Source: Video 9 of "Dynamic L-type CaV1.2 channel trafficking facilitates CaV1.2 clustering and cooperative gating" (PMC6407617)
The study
The authors express fluorescently tagged CaV1.2 channels in tsA-201 cells (a line derived from human embryonic kidney cells), film where the channels are and how they move inside the cell and near its surface, and test the part played by microtubules and actin filaments.

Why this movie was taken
It is one of a set comparing vehicle-treated cells with cells given drugs against the cytoskeleton. This cell was treated with 10 µM cytochalasin-D, which depolymerizes actin filaments; treatment was for 6 h before imaging. Red is CaV1.2 fused to tag-RFP, expressed with the accessory subunits β3 and α2δ. Live spinning-disk confocal recording of the cell volume over time (z steps 0.5 µm), at room temperature; single panel. Whether each frame is a projection is not stated for this movie. The printed clock runs from 0 to 119 s over 120 frames, about 1 s apart. Scale bar 10 µm.

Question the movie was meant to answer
How do CaV1.2-containing structures inside the cell behave over time when actin filaments have been depolymerized?

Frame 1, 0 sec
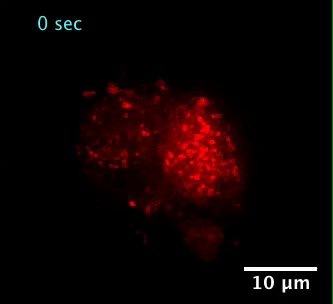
This tsA-201 cell is making tagged CaV1.2, the pore-forming subunit of the L-type calcium channel, and much of the visible channel sits in vesicle-like structures inside the cell. The channel is made in the ER, where β3 and α2δ promote its folding, export and surface expression, and it then moves through the Golgi to the plasma membrane; endocytosis returns some of it to endosomes for recycling or degradation. In other cells, microtubule motors drive long vesicle runs, while cortical actin and myosins tether vesicles, support short-range movement and shape endocytosis. After 6 h in cytochalasin-D, this cell tests how channel carriers behave with actin filaments lost and microtubules presumably still present.

CaV1.2 is unevenly distributed: dozens of puncta, many about 1 µm or smaller, crowd one side of the cell over a diffuse haze, while the other side holds scattered puncta, some near the edge. The crowd is probably a perinuclear endosome or Golgi region and the haze ER or out-of-focus channel, but no organelle marker confirms this. The dim area beside it could hold the nucleus. No continuous surface rim stands out. A faint, diffuse lobe may be a bleb or a neighbouring cell. Actin is unlabelled, and one frame cannot show whether the carriers move.

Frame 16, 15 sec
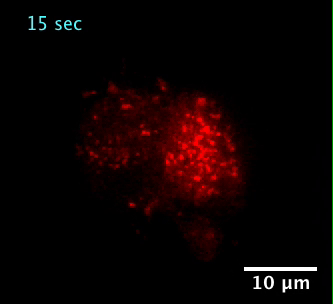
Most CaV1.2 carriers in this actin-depleted cell stay close to where they were for 15 s, which suggests they are confined or only intermittently engaged by motors. The isolated punctum at the lower edge, the pair in the dimmer region and the larger spots near the upper margin all remain in place, and no carrier makes a clear run of several micrometres. Within the crowd, neighbouring puncta shift slightly and change shape or brightness while the overall pattern persists, although puncta this crowded cannot be followed reliably.

One small punctum in the sparser region fades to about half within 10 s. Outlying spots at the upper margin and below the cell dim in step with it, so the cell has probably shifted slightly in focus; departure or bleaching of that one carrier would not dim distant spots together. Confinement without intact actin could come from microtubule attachment, membrane contacts or crowding, while some puncta may be stable organelles rather than transport carriers. The study's vehicle-treated cell rearranges far more over 15 s, so this stillness is not simply how CaV1.2 behaves in every such cell, though one cell of each kind cannot prove a drug effect.

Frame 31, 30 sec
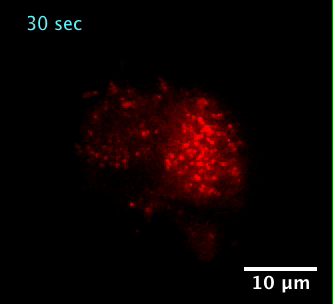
CaV1.2 carriers in this cell remain confined, including those along the outer flank of the crowd. The elongated group hugging the cell edge keeps its place to 30 s, with its parts blending and separating from second to second. A punctum about 2 µm farther along the margin becomes conspicuous by 22 s, but it brightens where a fainter punctum was already present around 10 s, so no carrier can be said to have run along the edge.

This flank punctum brightens as outlying spots at the upper margin and below the cell, which had peaked around 16 to 17 s, fade together. Opposite changes in widely separated places fit a small focus shift of the whole cell, with these structures lying at different depths, better than fresh transport.

The isolated lower punctum and the larger spots near the upper margin hold position, and the crowd keeps its overall pattern. The pair in the dimmer region looks longer or shorter from second to second by less than its own width, too little to indicate docking or fusion. The lobe dims slightly, probably through bleaching and focus, and gives no evidence of channel export.

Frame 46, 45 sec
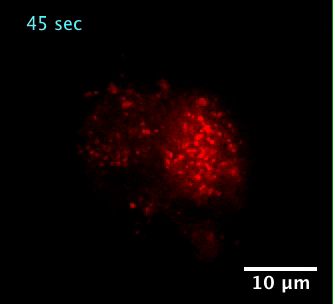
CaV1.2 carriers in this actin-depleted cell stay confined for another 15 s, so local wobble still outweighs transport. The lower isolated punctum, the large spots near the upper margin and the cluster on the crowd's inner flank keep their positions to well under a micrometre, and no carrier can be followed on a multi-micrometre run. Along the outer flank, puncta change only in brightness and shape; the one that brightened by 22 s stays bright in place, while outlying spots at the upper margin and below the cell are faint together around 40 s.

The pair in the dimmer region flickers between slightly longer and shorter outlines within seconds, and the small punctum beside it stays put. Changes this small and brief show neither fusion nor turning. Persistent confinement probably reflects attachment to microtubules or other membranes, since cortical actin should be largely lost, but organelle crowding could also hold carriers. Short runs between recorded time points, or along the depth axis, would be missed.

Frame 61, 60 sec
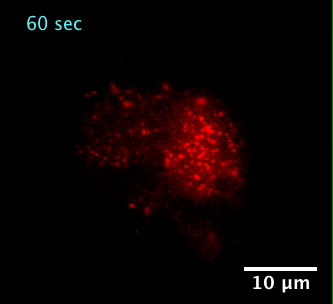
CaV1.2 carriers stay confined through a full minute in this actin-depleted cell. The lower isolated punctum, the large upper-margin spots and the cluster on the crowd's inner flank all hold their places, and no carrier makes a traceable long run. Longer observation strengthens the case for tethering, crowding or stable organelles over carriers merely pausing briefly between runs, although the crowded puncta still cannot be matched individually.

The clearest change is shared across the cell. Around 48 to 52 s the spots just outside the upper margin, a small punctum in the sparse region and faint puncta below the cell all brighten, and most fade again by about 55 s, while the punctum on the outer flank dims and then partly recovers. Simultaneous, opposite changes at sites many micrometres apart are best explained by the cell moving slightly through focus, so they show no arrival or delivery of channels. The pair in the dimmer region and the spot next to the lower isolated punctum stay in place, with only second-to-second changes in outline or sharpness. Nothing along the crowd's outer flank indicates net transport toward the surface.

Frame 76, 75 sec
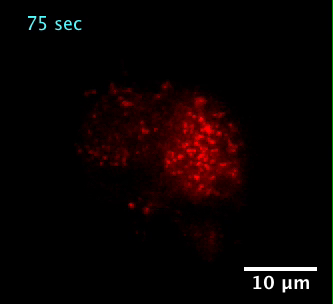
The CaV1.2 carriers in this actin-depleted cell remain confined for another 15 s, with no traceable long run. The lower isolated punctum and the large upper-margin spots stay in place, and the crowd keeps its layout. Channel-bearing membranes on its inner flank appear as several close puncta that blend and separate from one second to the next without spreading. This probably reflects closely packed endosomes imaged near the limit of resolution, with some local jostling, and it gives no evidence of fission.

The outlying spots at the upper margin and below the cell brighten together again around 71 to 75 s, more weakly than near 50 s. Their repeated, joint recovery at fixed sites favours small focus shifts of the whole cell over channels coming and going. The spot beside the lower isolated punctum and the pair in the dimmer region fluctuate slightly in outline and brightness without moving away. Such stillness is compatible with tethering or crowding that does not require intact actin, but cannot identify the restraint.

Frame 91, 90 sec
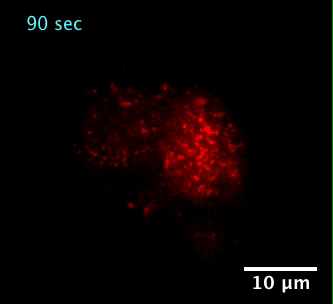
CaV1.2 carriers in this actin-depleted cell still hold their places. Over these 15 s the lower isolated punctum, its neighbour and the large upper-margin spots keep their positions, the crowd keeps its layout, and no carrier makes a traceable long run.

The main change is in brightness. The lower isolated punctum loses roughly 40% of its signal without moving, while the outlying spots at the upper margin and the faint puncta below the cell fade in step with it. The crowd dims only by about 5% over the same time, so bleaching alone is unlikely; a shift of the whole cell away from the focus of these spots explains the joint fading better, and it is no evidence of channel delivery or loss.

On the crowd's inner flank, the channel-bearing membranes look like a short streak at 90 s, but this brief blending of neighbouring puncta needs no fusion or tilting. With actin filaments presumably depleted, microtubules, membrane contacts or crowding remain candidate restraints.

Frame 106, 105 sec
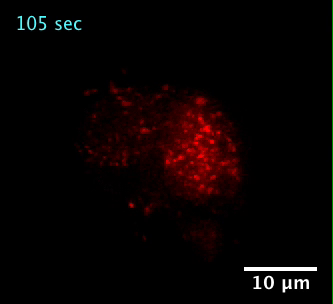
CaV1.2 carriers stay in place in this actin-depleted cell, and none makes a traceable long run between 90 and 105 s. The large upper-margin spots, the lower isolated punctum and its neighbour stay where they were, while the crowd keeps its layout. On the crowd's inner flank and in the pair in the dimmer region, the outlines still fluctuate from second to second, with no lasting fusion or division.

The lower punctum regains brightness from about 102 s, and spots at the upper margin, just beyond it and below the cell recover in step, at the sites they occupied before, while the punctum on the outer flank dims. This joint return rules out bleaching as the main cause of the earlier dimming and fits the whole cell moving back through focus. The faintest spots probably sit on thin cell extensions or membrane fragments; nothing shows channels travelling there. Restraint that survives actin loss remains plausible, but its source is unresolved.

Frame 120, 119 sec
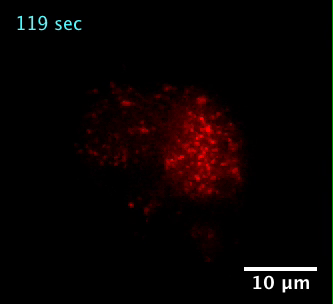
CaV1.2 carriers end the two minutes much as they began in this actin-depleted cell, with no traceable long run in this last interval. The lower isolated punctum and its neighbour, the large upper-margin spots and the cluster on the crowd's inner flank hold position, while puncta within the crowd change shape and brightness without a consistent direction.

The outlying spots and the lower punctum, bright together at 105 s, fade together again by about 112 s, supporting movement through focus rather than channel delivery. A small spot flickers at the tip of the faint lobe from about 116 s, but no carrier can be followed travelling there.

Across the movie, no directed transport can be demonstrated. Over two minutes the sparse side creeps by only about 0.3 µm, its puncta moving together, while the crowd shifts by about 0.1 µm or less; shared creep reflects the cell rather than motors. The study's vehicle-treated cell loses most of its puncta pattern within a minute, whereas this one keeps it. The contrast fits reduced mobility after cytochalasin-D, but one cell each, differing in shape and crowding, cannot establish it. A review describes tsA-201 work, possibly this study, in which disrupting either filament system largely halted CaV1.2 vesicles (PMC8197997).

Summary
CaV1.2 is made in the ER, matures through the Golgi with help from β3 and α2δ, and cycles between plasma membrane and endosomes. In other cells, microtubule motors drive long vesicle runs, while actin supports short-range movement and tethering (PMC4071412). In this cell, 6 h of cytochalasin-D should have depolymerized most actin filaments. CaV1.2 remained in dozens of puncta, densely crowded on one side of the cell and sparse on the other, and this layout was almost unchanged at 119 s. Puncta fluctuated in outline and brightness but held their places; the sparse side crept together by about 0.3 µm and the crowd by about 0.1 µm or less. No directed run could be demonstrated. Outlying spots faded and returned together, peaking near 17, 50, 73 and 105 s, which points to focus shifts of the whole cell rather than carriers leaving and arriving. General fading probably reflects bleaching, so it is no evidence of channel loss. Microtubules, membrane contacts or crowding could hold the carriers; the movie does not distinguish them.

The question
With actin presumably depolymerized, CaV1.2 structures in this cell stay punctate and nearly stationary, without a traceable multi-micrometre run. The isolated lower puncta and the preserved layout of the crowd show this best at 0, 30, 60, 90 and 119 s. In the study's vehicle-treated cell the puncta rearrange much faster: similarity of the puncta pattern to itself falls to about 0.5 after 10 s and 0.13 after 60 s, against about 0.87 and 0.77 here, with comparable fading. This contrast fits reduced mobility after cytochalasin-D, and a review reports that disrupting actin or microtubules largely halted vesicular CaV1.2 in tsA-201 cells, possibly describing this same study (PMC8197997). One cell per condition, differing in shape and crowding, cannot establish the effect. Actin is unlabelled, crowded puncta cannot be matched individually, and depth movement or fast runs could be missed. General ill health after 6 h of drug could also still the carriers.

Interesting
First, stillness here exceeds that of the study's nocodazole-treated cell, whose pattern similarity falls to about 0.36 after 60 s, and approaches that of the cell given both drugs, about 0.84. If it holds in more cells, actin would help move these carriers or keep them free to move. In HeLa cells, by contrast, latrunculin B left EGF-containing endosomes moving rapidly in random directions (PMC3098849). Confidence is low with one cell each; tracking many cells, with drug washout and ATP and viability controls, would test it.

Second, a channel-poor pocket a few micrometres wide persists in the lower outer part of the crowd from the first seconds. It could be a vacuole or another organelle excluding carriers. Its presence is moderately certain, its identity unknown; nuclear, lysosomal and fluid-phase dyes would identify it.

Third, an elongated structure beyond the upper margin, next to the sparse region, already shows two parts by about 10 s. The outer part fades and returns in step with distant spots, near 50 and 105 s, so this is probably two neighbouring membranes at different depths rather than a tubule dividing. Confidence is moderate; full volumetric imaging with a membrane label would settle it.

